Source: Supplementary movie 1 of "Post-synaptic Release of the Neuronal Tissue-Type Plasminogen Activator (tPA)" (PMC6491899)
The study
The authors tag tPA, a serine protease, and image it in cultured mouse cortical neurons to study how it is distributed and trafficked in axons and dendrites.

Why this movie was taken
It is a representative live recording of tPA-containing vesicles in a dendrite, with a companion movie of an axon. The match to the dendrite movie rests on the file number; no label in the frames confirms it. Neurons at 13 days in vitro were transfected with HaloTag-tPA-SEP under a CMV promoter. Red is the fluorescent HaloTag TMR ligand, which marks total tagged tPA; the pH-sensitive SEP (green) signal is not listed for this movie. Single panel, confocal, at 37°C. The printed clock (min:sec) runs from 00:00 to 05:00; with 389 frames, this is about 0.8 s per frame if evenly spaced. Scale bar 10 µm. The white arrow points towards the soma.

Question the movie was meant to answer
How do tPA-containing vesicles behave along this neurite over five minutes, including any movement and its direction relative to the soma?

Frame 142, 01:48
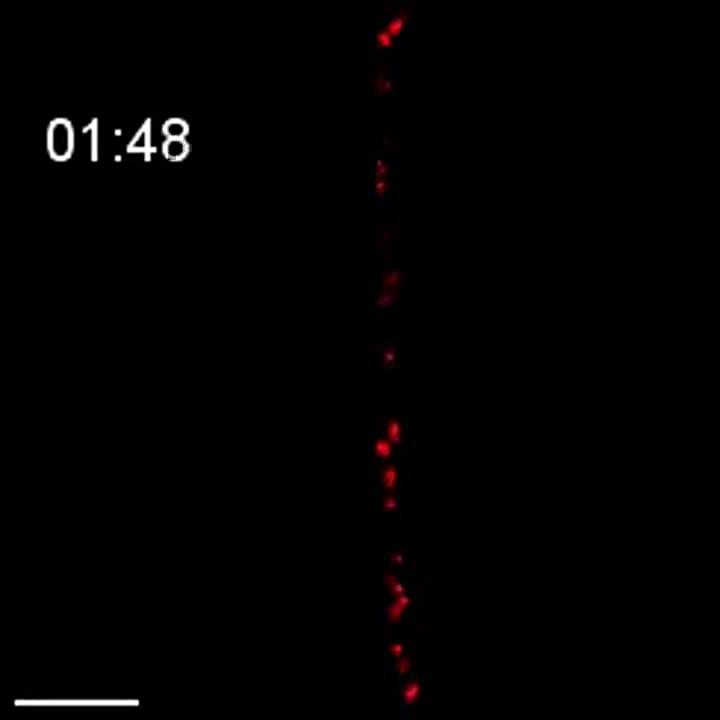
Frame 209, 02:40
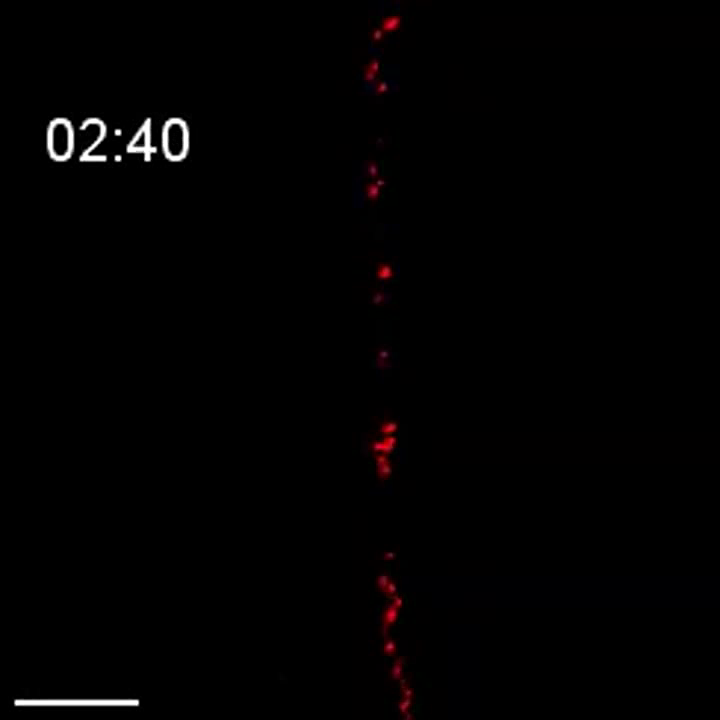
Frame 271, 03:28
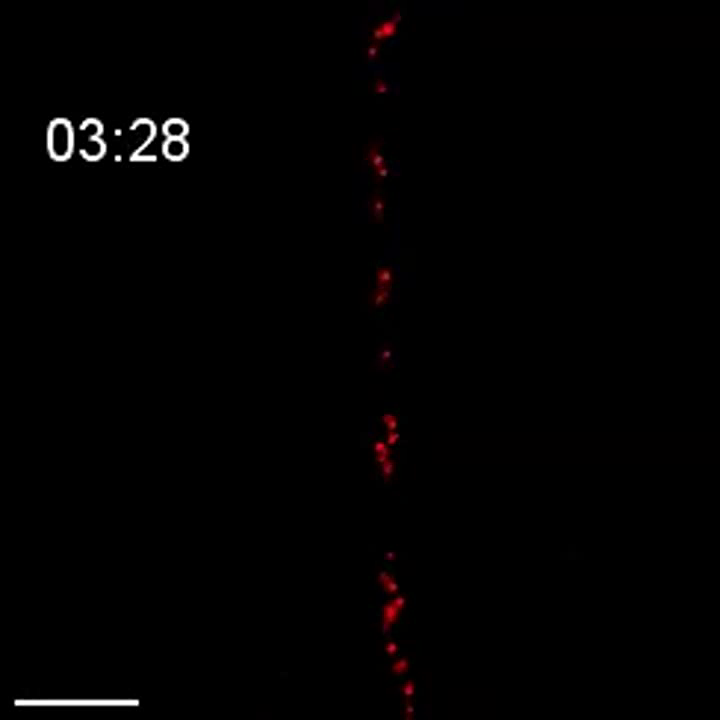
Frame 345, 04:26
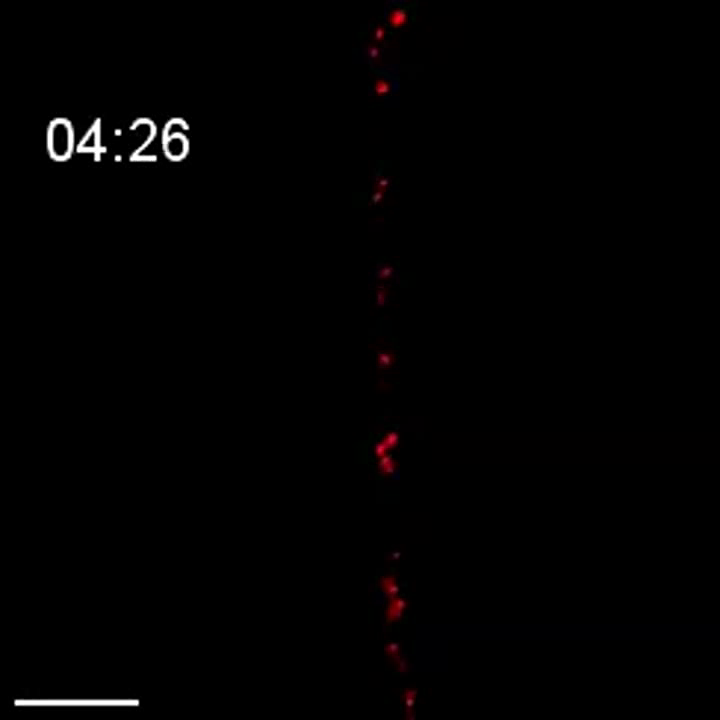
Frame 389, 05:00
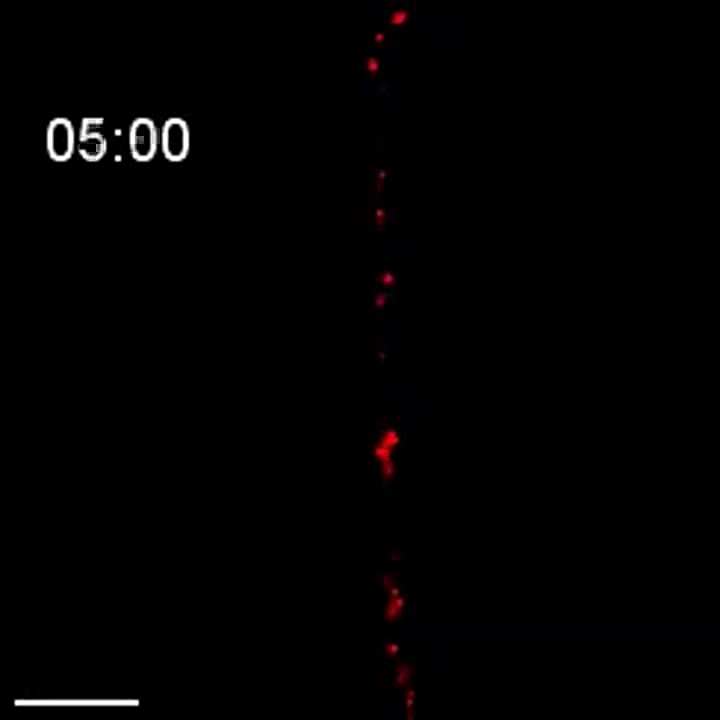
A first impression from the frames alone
Each out-and-back trip is faster on its outward leg than on its somaward leg. Three turnarounds share one asymmetry. At 02:48-03:07 a carrier creeps about 4 µm somaward (about 0.2 µm/s), and the return from the same spot covers over 4 µm in 5 s (almost 1 µm/s). At 04:33-04:46 a carrier goes 6.7 µm somaward at about 0.5 µm/s, then returns at about 1.6 µm/s, the fastest haul seen. At 04:46-04:56 the outward leg takes about 4 s and the way back about 6 s over a similar distance. Somaward runs without a turnaround reach 0.9-1 µm/s (01:28-01:46), so somaward travel is not always slow. Inference: the two legs may use different motors or motor numbers, with a fast kinesin outward and a pausing or opposed state inward. A return on an oppositely oriented microtubule is an alternative. With three cases and uncertain vesicle identity, chance remains possible.

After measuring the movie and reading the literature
Faster-outward vesicle trips: one clear case of three
Of three vesicle turnarounds said to be faster going away from the cell body, only one is clearly so (1 of 3): in another the fast outward run began with a second vesicle, and in the third the two legs ran at nearly the same speed, so no general rule about direction is shown.

The tests that would show why two legs differ in speed (motor knockdown, dynein inhibition, microtubule polarity, blind tracing in many dendrites) cannot be run here. What can be checked is whether the legs differ, and that holds clearly in 1 of 3 claimed trips.

Seen: vesicles carrying tPA shuttle both ways between resting clusters. At about 04:33 a bright vesicle leaves a distal resting site, moves 6.65 µm towards the soma at 0.48 µm/s (0.75 without pauses), waits beside a dim spot, and returns 6.43 µm at 1.66 µm/s. It is followed in almost every frame. The contrast survives dropping its largest step, moving the leg ends, four pause thresholds and a 2D retrack.

The first trip is different. A vesicle creeps 4 µm somaward, mostly by pausing. The fast outward run starts about 3 µm nearer the soma, when a second vesicle leaves a bright resident pair. Both are visible in frames 246-248; they move out as one brighter body, then separate, and summed brightness fits two vesicles. Which one runs on is unresolved. The third trip is nearly symmetric (0.92 out, 0.91 back without pauses), although looser definitions give ratios up to 1.3.

More widely, seven out-and-back pairs lean outward, but not firmly: 5 of 7 at one threshold (p = 0.031), 6 of 7 at a looser one (p = 0.031), 3 of 7 at a stricter one (p = 0.375). Removing any pair but one raises p to 0.062 at the first two. Tracing was not blind. Unpaired runs do not differ significantly (p = 0.09-0.25), and somaward hauls near 1 µm/s exist. The axon movie has no usable turnaround, and its somaward hauls are not slower.

The source paper pools dendritic speeds at 0.94 µm/s outward and 0.86 somaward and draws turnarounds in Figure 3D. Reading slopes by eye, outward is steeper in about 3 of 6. Supplementary 3 and 4 and Figure 6 give no speeds. A faster outward direction is published for peptide vesicles in sensory axons (PMC2838897); BDNF vesicles in cortical dendrites have equal medians (PMC4523857).

Inferred: ordinary bidirectional transport with broad speed variation, perhaps with a slight outward lean in this one dendrite. That each trip is faster outward is not supported; which motors or tracks carry each leg is untested.

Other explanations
(1) A real but modest outward advantage from different motors or motor numbers, about 20%. For: trip 2, lean of the seven pairs, direction of the paper's pooled means. Against: threshold-dependent, trip 3 near equal, Figure 3D traces split evenly, one dendrite, no motor data.
(2) The legs run on differently oriented microtubules, as dendrites hold both orientations (established knowledge). Untested; cannot be separated from (1) here.
(3) Different vesicles on the two legs. For: a second body is seen in trip 1 and pairs crossing clusters are ambiguous. Against: trip 2 is followed almost every frame.
(4) Codec or tracing artefact as main cause, about 5%. For: block compression blurs single steps, and some ratios move with leg ends. Against: static noise is small, no duplicate frames, and trip 2 survives a 2D retrack and dropping its largest step.

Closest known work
PMC6491899 (source, opened): same vesicles and method; pooled dendritic means slightly higher outward; turnarounds drawn but legs not compared.
PMC2838897 (opened at passages), nearest for the asymmetry: peptide dense-core vesicles in trigeminal axons 'move faster away from the soma than toward the soma'. Same direction; differs in axon, cargo, slow speeds (0.4 µm/s or less), no paired legs in the passages read.
PMC4523857 (opened at passages), nearest dendritic case, against the claim: BDNF vesicles in cortical dendrites, 20% moving back and forth, median 0.5 µm/s both ways.
PMC10662051 (opened at passages): vesicles with purified dynein and kinesin-3 reverse without regulators, and opposing motors do not change run velocity; in vitro.
PMC4039462 (opened at passages): defines speed between pauses and reversals in Drosophila neurites; no paired legs in the passages read.
PMC8209480 (opened at passages): Golgi-like organelles in dendrites; no leg speeds in the passages read.
Left as new: only a leg-by-leg contrast in one tPA vesicle.

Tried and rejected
Trip 1 as one vesicle: frame-by-frame view and photometry show a second body. Trip 3 as asymmetric: near equal at thresholds 0.3 and 0.5, though 1.30 at 0.15. Seven-pair rule: not stable to threshold, leg ends or leaving one out. Duplicate frames and static noise checked. Independent 2D retrack of trips 2 and 3 agrees within 2.3 px, but it was guided by the first trace. Axon kymograph too dense except distally. Crowded proximal clusters (y 420-480, 560-700 px) were only partly tracked, so turnarounds there are under-sampled. A check failed on a missing module.

